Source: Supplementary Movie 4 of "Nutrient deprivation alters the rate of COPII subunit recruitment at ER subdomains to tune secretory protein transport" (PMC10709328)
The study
The authors use CRISPR/Cas9 to add HaloTag to native COPII subunits and regulators in human RPE1 (retinal pigment epithelial) cells, then film the tagged proteins live to measure their behaviour at ER subdomains.

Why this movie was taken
It is one of four matching movies (Sec16a, Sec23a, Sec31a, TFG) describing these proteins, apparently in nutrient-replete medium. This one shows HaloTag-TFG made from its own gene, not overexpressed. TFG binds Sec23 and has been suggested to organise COPII transport intermediates between the ER and the ER-Golgi intermediate compartment. White signal is HaloTag-TFG labelled with a fluorescent HaloTag ligand (JFX650 in the matching figure). Single panel, lattice light-sheet microscopy; whether frames are projections or single planes is not stated. The printed clock, read as min:s, runs 00:00 to 02:58 over 60 frames, about 3 s apart. Scale bar 10 µm.

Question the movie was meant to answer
Where is TFG in the cell, and how do the labelled structures behave over time?

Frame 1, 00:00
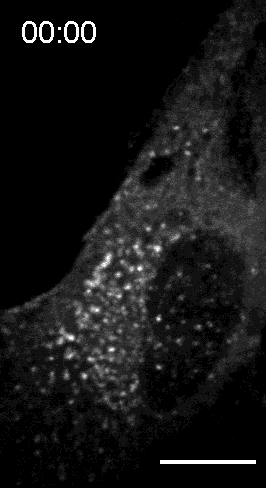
This RPE1 cell is sorting newly made secretory proteins out of its ER at many small exit sites. At such sites, Sec16 marks the ER subdomain, Sec23/Sec24 gathers cargo and Sec13/Sec31 forms the outer coat; carriers then deliver cargo to the nearby ER-Golgi intermediate compartment. TFG binds Sec23 and self-assembles into oligomers in other work, so it is thought to hold COPII intermediates in the narrow gap between the two compartments. Because the tag sits on TFG's own gene, overexpression should not drive its clustering here.

TFG is already split into two pools: discrete puncta, mostly around half a micrometre or less, and a dimmer cytosolic haze that could exchange with them. The puncta crowd beside one flank of the nucleus, probably around the Golgi, though no Golgi marker confirms this, and thin out toward the periphery. Some join into short chains, which may be neighbouring exit sites too close to resolve. The nucleus largely excludes the haze; the spots across it probably lie on ER above or below, if this is a projection or thick section.

One frame cannot show whether these sites persist, move, fuse or turn over, which is what the time series will test.

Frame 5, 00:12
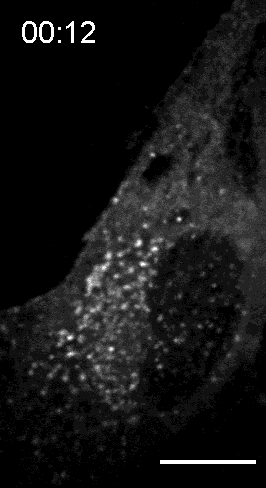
The exit sites mostly hold their places while TFG-bearing material shifts locally around them. Many puncta in the juxtanuclear crowd can be followed across these 12 s with only sub-micrometre jitter, including an isolated bright one and a branched group on the outer flank. That fits structures tethered to ER, which itself wobbles, rather than freely diffusing condensates or carriers on long microtubule runs.

The chain facing the cell edge is more plastic: by 00:03 it resolves into a short rod and a broader clump, which keep changing shape and look connected again by 00:12. Neighbouring sites shifting against each other, or short tubular intermediates flexing, could explain this; true fission and fusion are not resolved.

Several puncta in the upper extension fade, while one just above the nucleus becomes conspicuous. TFG exchange with the cytosol could do this, but so could movement through the imaged depth, so turnover remains unproven.

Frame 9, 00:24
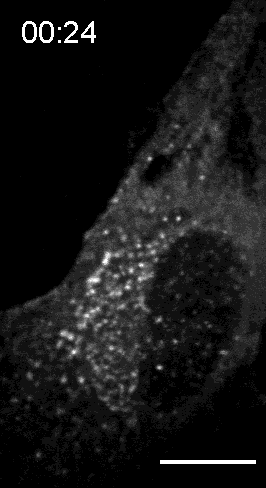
TFG-bearing sites keep rearranging within a stable juxtanuclear territory, and individual sites change more than the population does. The chain facing the cell edge changes most: its broad clump draws into a compact spot by 00:18, and by 00:24 the chain reads as an upper rod, a faint link, a short bar and a small separate punctum. Crowded exit sites shifting apart, or TFG-coated intermediates reshaping, could both produce this. The branched outer group and a forked structure against the nucleus persist, supporting anchorage to the ER.

Brightness also varies at near-fixed positions. The isolated punctum low in the crowd gains a brief neighbour at 00:15, then dims from 00:21, while one overlying the lower nucleus brightens at about the same time. These opposite changes argue against uniform bleaching and fit local TFG gain and loss, though axial movement remains possible. The punctum just above the nucleus dims and then returns, so its earlier brightening was probably flicker rather than new assembly.

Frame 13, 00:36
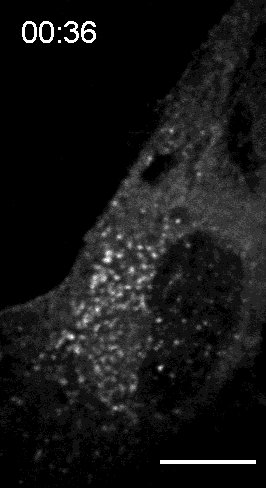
TFG-bearing sites keep remodelling at near-fixed addresses, and here neighbouring structures come together rather than only separating. In the chain facing the cell edge, the upper rod becomes two-lobed at 00:27, compacts by 00:30, then reads as a pair of touching spots. Below it, the bar, an arc-shaped neighbour and the small punctum draw into an irregular cluster by 00:36. Because these pieces separated and regrouped within tens of seconds, they are probably neighbouring exit sites or intermediates jostling on a shared stretch of ER; membrane fusion cannot be claimed at this resolution.

The branched outer group similarly goes from separate lobes to a bent, nearly continuous line, which could be a flexing tubule or closely aligned sites. The fork against the nucleus fades at 00:30 and reappears in place, so dimming need not mean disassembly. The punctum over the lower nucleus stays bright, outlasting the flicker around it. The juxtanuclear territory itself does not change.

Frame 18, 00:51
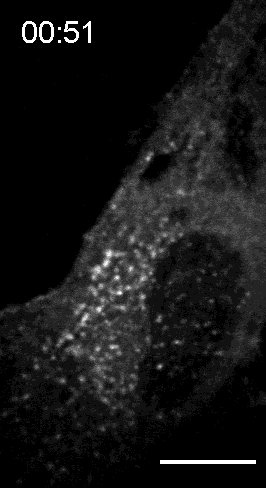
TFG-bearing sites line up into longer, more continuous structures along the flank facing the cell edge, without leaving their territory. The two-lobed upper spot broadens at 00:39, stretches into a rod by 00:42, and by 00:45 forms a bent line with one arm toward the nucleus and the other running down the chain. This hook, roughly 2 µm or more along its path, is still recognisable at 00:51, so it outlasts single-frame flicker. A flexible tubular ER-to-Golgi intermediate carrying TFG, like those described in other work, could look this way, but so could adjacent exit sites brought into line by ER movement.

Further down, a row of sites briefly merges into a line at 00:45 and separates into spots again by 00:48, which favours jostling there. Two puncta mid-crowd flare at 00:42 and then dim, while the one just above the nucleus fades and is no longer conspicuous. The punctum over the lower nucleus dims but keeps its position, suggesting that its address is steadier than its TFG signal.

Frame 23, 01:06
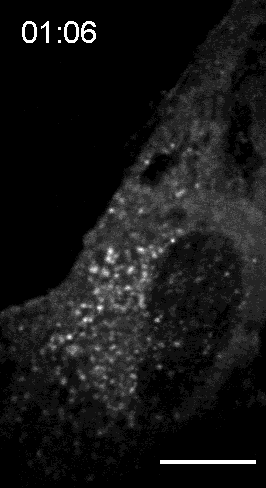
TFG-bearing sites break up one elongated arrangement and gather another around a TFG-poor space, while the juxtanuclear territory stays put. The hook facing the cell edge loses its arm toward the nucleus: by 00:54 mainly an upper spot and a short rod remain, and by 01:06 these form a compact clump beside separate spots. Its roughly 10 s lifetime favours transient alignment of neighbouring sites, although a tubular intermediate could also retract or split.

Lower on the same flank, sites that lay in a diagonal row at 00:51 open by 00:57 into a ring about 1.5 µm across, which keeps its place to 01:06. Separate spots make up its wall, so sites on a looped stretch of ER or around an unlabelled organelle would both fit. One hollow TFG assembly is unlikely, because those measured in HeLa cells average about 0.36 µm (PMC12009431). Just below the ring, the outer group draws into a nearly continuous line of about 3 µm at 01:03 and breaks into spots by 01:06.

Against the nucleus, the fork seen earlier narrows by 00:54 to a single rod of roughly 1.5 µm at the same address, which bends at 01:00 and remains at 01:06. That suits one long-lived TFG-bearing structure, either a tubule or a row of ER-tethered sites. The punctum over the lower nucleus brightens again at 01:00 before fading, which fits reversible TFG loading or a shift in depth.

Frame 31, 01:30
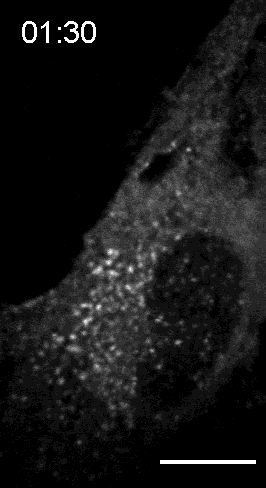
TFG-bearing sites keep changing shape and brightness on a scaffold that outlasts each rearrangement. Facing the cell edge, the compact clump stays recognisable for the full 24 s: it is elongated at 01:18, links into a zigzag with the spots below it at 01:27, then loosens again by 01:30. This repeated joining and loosening strengthens the case for neighbouring exit sites shifting together, although a flexible intermediate could briefly bridge them.

Lower on this flank, the ring of spots stays centred on the same place, still about 1.5 µm across, through 01:30, although its wall weakens at 01:24. Having lasted more than 30 s, it is steadier than the hook and so less likely to be a chance alignment; sites along a persistent loop of ER or around an organelle would explain it. The outer group below it curves into a short arc at 01:09–01:12, becomes a diagonal row by 01:18, and is still made of separate spots at 01:27–01:30.

The short line against the nucleus blurs and sharpens but holds its place until 01:27, then weakens. At the nucleus's upper margin, the brightest punctum drops sharply by 01:09, while neighbouring sites persist. That uneven loss fits local TFG release, or a shift in depth, rather than collapse of the exit-site population.

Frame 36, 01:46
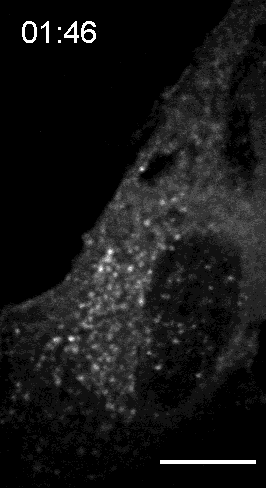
TFG-bearing sites realign again within their territory, and one row loses its bright TFG focus as its neighbours persist. Facing the cell edge, the separate pieces of the clump draw together: they form a short slanted rod beneath the upper spot by 01:43 and a nearly continuous line of about 2 µm by 01:46. This stepwise gathering again suits neighbouring sites pulled into line on shared ER, or a bridging tubule.

Farther down, sites line up diagonally at 01:36–01:39, the lower end brightens at 01:43, then the row fades by 01:46. TFG release could explain this, but fresh puncta appearing above the crowd at the same time make a shift in imaged depth plausible. By contrast, an isolated mid-crowd punctum stays almost exactly in place despite dimming at 01:43; it has kept this address to within about 0.2 µm since the first frame, which supports ER anchoring.

Between the cell edge and the TFG-poor gap, a punctum present since the first frame brightens again from 01:36 and slides another 0.7 µm along the gap's flank by 01:46. It has now moved about 2 µm while the gap stayed put. At roughly 1 µm per minute this is much slower than a typical motor-driven run, so an exit site carried by slowly moving ER is the likelier explanation, though no ER marker shows it.

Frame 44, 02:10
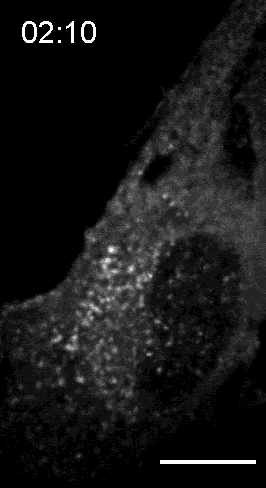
TFG-bearing sites go through another full cycle of joining and separating, while certain addresses hold. Facing the cell edge, the line seen at 01:46 breaks into spots by 01:49, regathers at 01:58 into a slanted, almost unbroken line of about 2.5–3 µm, then splits by 02:01. Its pieces next stack into a short column at 02:07 and curve into a hook by 02:10. The uppermost spot barely moves throughout and gains roughly 15% in TFG signal, so the chain probably swings and realigns beside one anchored site that is loading TFG. Neighbouring sites riding on moving ER explain this most simply, but a tubule that bridges them briefly would look similar.

The isolated mid-crowd punctum also keeps its place, and a short rod against the nucleus persists, though fainter at the end. The punctum beside the TFG-poor gap creeps another 0.4 µm to the gap's lower end by 02:04 and then stops there, dimmer and flickering but still present at 02:10. One site can therefore hold TFG for about two minutes while it shifts, so its changes in brightness need not mean assembly and disassembly.

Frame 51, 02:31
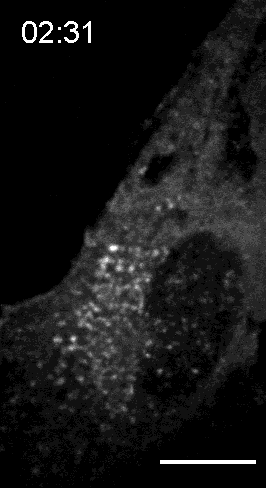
TFG-bearing sites open out the hook facing the cell edge and line up in a new direction, around addresses that hold. By 02:19 the hook has separated into a short arm and a brighter spot; that spot and the isolated mid-crowd punctum then sit side by side. The mid-crowd punctum and the uppermost spot barely move over these 21 s, which strengthens the case for anchored sites with mobile neighbours. The uppermost spot is now about a quarter brighter than at 01:30–01:46, although bright puncta elsewhere in the cell have dimmed slightly, so it has probably gained TFG locally, or moved into better focus.

From 02:19 spots gather at the nuclear margin, and by 02:28 a broken row of about 4.5 µm links them with the uppermost spot. Because it stays beaded, it is more likely a string of sites along shared ER than one tubule.

The short rod against the nucleus, which I described as fading, sharpens again and reaches roughly 2–2.5 µm at 02:25. Its continuity keeps it the best tubule candidate. The punctum beside the TFG-poor gap stays at the gap's lower end and brightens at 02:19, so this is renewed signal at a site that persisted.

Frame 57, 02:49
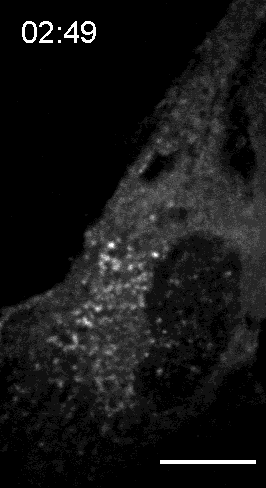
TFG-bearing sites next to the anchored uppermost spot curl into a ring and then open again. The short arm and its neighbouring spot, which have flanked a TFG-poor centre since about 02:10, bend into an arch by 02:37, close by 02:40–02:43 into a ring about 1.3 µm from wall to wall and 2 µm overall, and loosen into a broken arc by 02:49. The centre outlasts the closure, so sites on a looped stretch of ER, a curved tubule, or sites around an unlabelled organelle are all plausible. A similar ring held its place lower on this flank at 00:57–01:30, so such loops recur. Both are several times wider than the hollow TFG assemblies of about 0.36 µm measured in HeLa cells (PMC12009431).

The broken row toward the nucleus loses its middle members by 02:40, yet its end punctum at the nuclear margin stays in place and is brighter by 02:49, so neighbouring sites evidently gain and lose TFG signal independently. The punctum beside the TFG-poor gap, in contrast, is still clear at 02:37 and fades in place by 02:43. In the outer group, a compact punctum lengthens into a bent rod by 02:40–02:43 and remains hooked at 02:49. The short rod against the nucleus also persists, adding to the case for a stable structure there.

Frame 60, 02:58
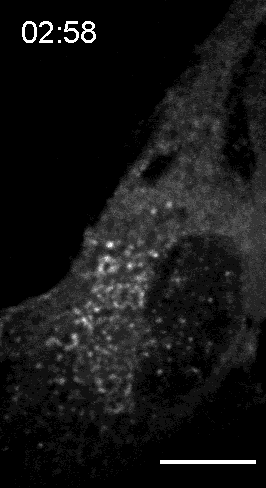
TFG-bearing sites close back into a ring beside the anchored uppermost spot. The broken arc becomes a triangle of spots by 02:52, which stays linked toward the uppermost spot at 02:55, then forms a ring about 1.3 µm from wall to wall by 02:58. Closing twice around the same TFG-poor centre strengthens the case for a looped tubule, or for sites around ER or another organelle, over a chance arrangement.

The hooked outer rod and the short rod against the nucleus both persist, favouring structures that outlast flicker. The nuclear-margin punctum dims by 02:52 but keeps its place. Above the crowd, one punctum shifts about 0.6 µm away from the crowd while its neighbour, dim at 02:49, regains brightness in place.

Over three minutes, TFG occupies a stable juxtanuclear territory. Several addresses last the whole movie, including the mid-crowd punctum, the one over the lower nucleus and the short rod, while many neighbours rearrange around them. In other mammalian cells, tagged COPII proteins stayed on the ER through two-minute movies (PMC7390636), so ER-tethered exit sites with nearby intermediates are the likeliest reading here. Without ER or cargo markers, transport itself is not shown.

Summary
COPII exports newly made secretory proteins at ER exit sites. TFG binds Sec23 and, in other work, self-assembles and gathers exit-site elements into larger clusters, including in RPE1 cells (PMC4885023). In this cell, endogenous TFG occupies a juxtanuclear crowd of puncta, sparser peripheral puncta and a cytosolic haze that the nucleus largely excludes. The crowd keeps its territory from 00:00 to 02:58 while its members rearrange. Facing the cell edge, sites form a hook at 00:45–00:51, break up by 01:06, realign at 01:46 and 01:58, and close into a ring at 02:40–02:43 and again at 02:58. Lower on that flank, another ring of spots holds its place from 00:57 to 01:30. Several structures last the whole movie at fixed addresses: an isolated mid-crowd punctum, one over the lower nucleus and a short rod, at first forked, against the nucleus. An uppermost spot stays near one place from about 00:57 and brightens by about a quarter between 01:46 and 02:31. Neighbouring sites shifting on moving ER, with TFG signal changing locally, would explain most of this, although flexible tubules remain possible.

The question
The movie answers this partly. Location is clear at the cell level: TFG concentrates in puncta beside the nucleus, with fewer peripheral puncta and a diffuse cytosolic pool, at both 00:00 and 02:58. Behaviour is clear at the level of shape and position: most structures jitter or rearrange locally, some keep their address, and chains join and separate (00:36, 01:30, 02:10, 02:58). The longest displacement followed was slow: a punctum between the cell edge and the TFG-poor gap slid about 2.4 µm in two minutes (00:03–02:04), then stopped and faded after 02:37. I followed no fast long-range run, though 3 s sampling could miss one. This fits work in which tagged COPII proteins stay with the ER (PMC7390636). The movie cannot identify puncta as exit sites or intermediates, separate fusion from close approach, or distinguish TFG turnover from movement in depth. Cargo transport is not shown.

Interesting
First, rings about 1.3–1.5 µm from wall to wall surround TFG-poor centres at two places (00:57–01:30; 02:40–02:43 and 02:58). They could be looped tubules, or sites around ER or another organelle, and they are too wide to be single hollow TFG assemblies, which average about 0.36 µm in HeLa cells (PMC12009431). I am confident of the shape but not its identity; volumetric super-resolution with ER, ERGIC and endolysosome markers would test it.

Second, puncta flicker independently at near-fixed positions, such as the one over the lower nucleus (00:24–01:06). Eight followed puncta show almost no shared fluctuation, so refocusing of the whole field is not the cause. TFG may load and unload while the site remains, but TFG assemblies in HeLa cells recovered little after bleaching (PMC12009431), and single puncta could still move in depth. Confidence is moderate to low; two-colour volumetric imaging with Sec16a, plus single-site FRAP, would test it.

Third, the brightest puncta dim by about a quarter across the whole cell, not only at its edges, while the haze stays level. The matching Sec16a and Sec31a movies also lose punctum brightness, so bleaching or focus loss is more likely than release specific to TFG, although the level haze is not explained by bleaching alone. Confidence in the cause is low; whole-cell volumes with bleaching controls and a stable ER marker would separate these.

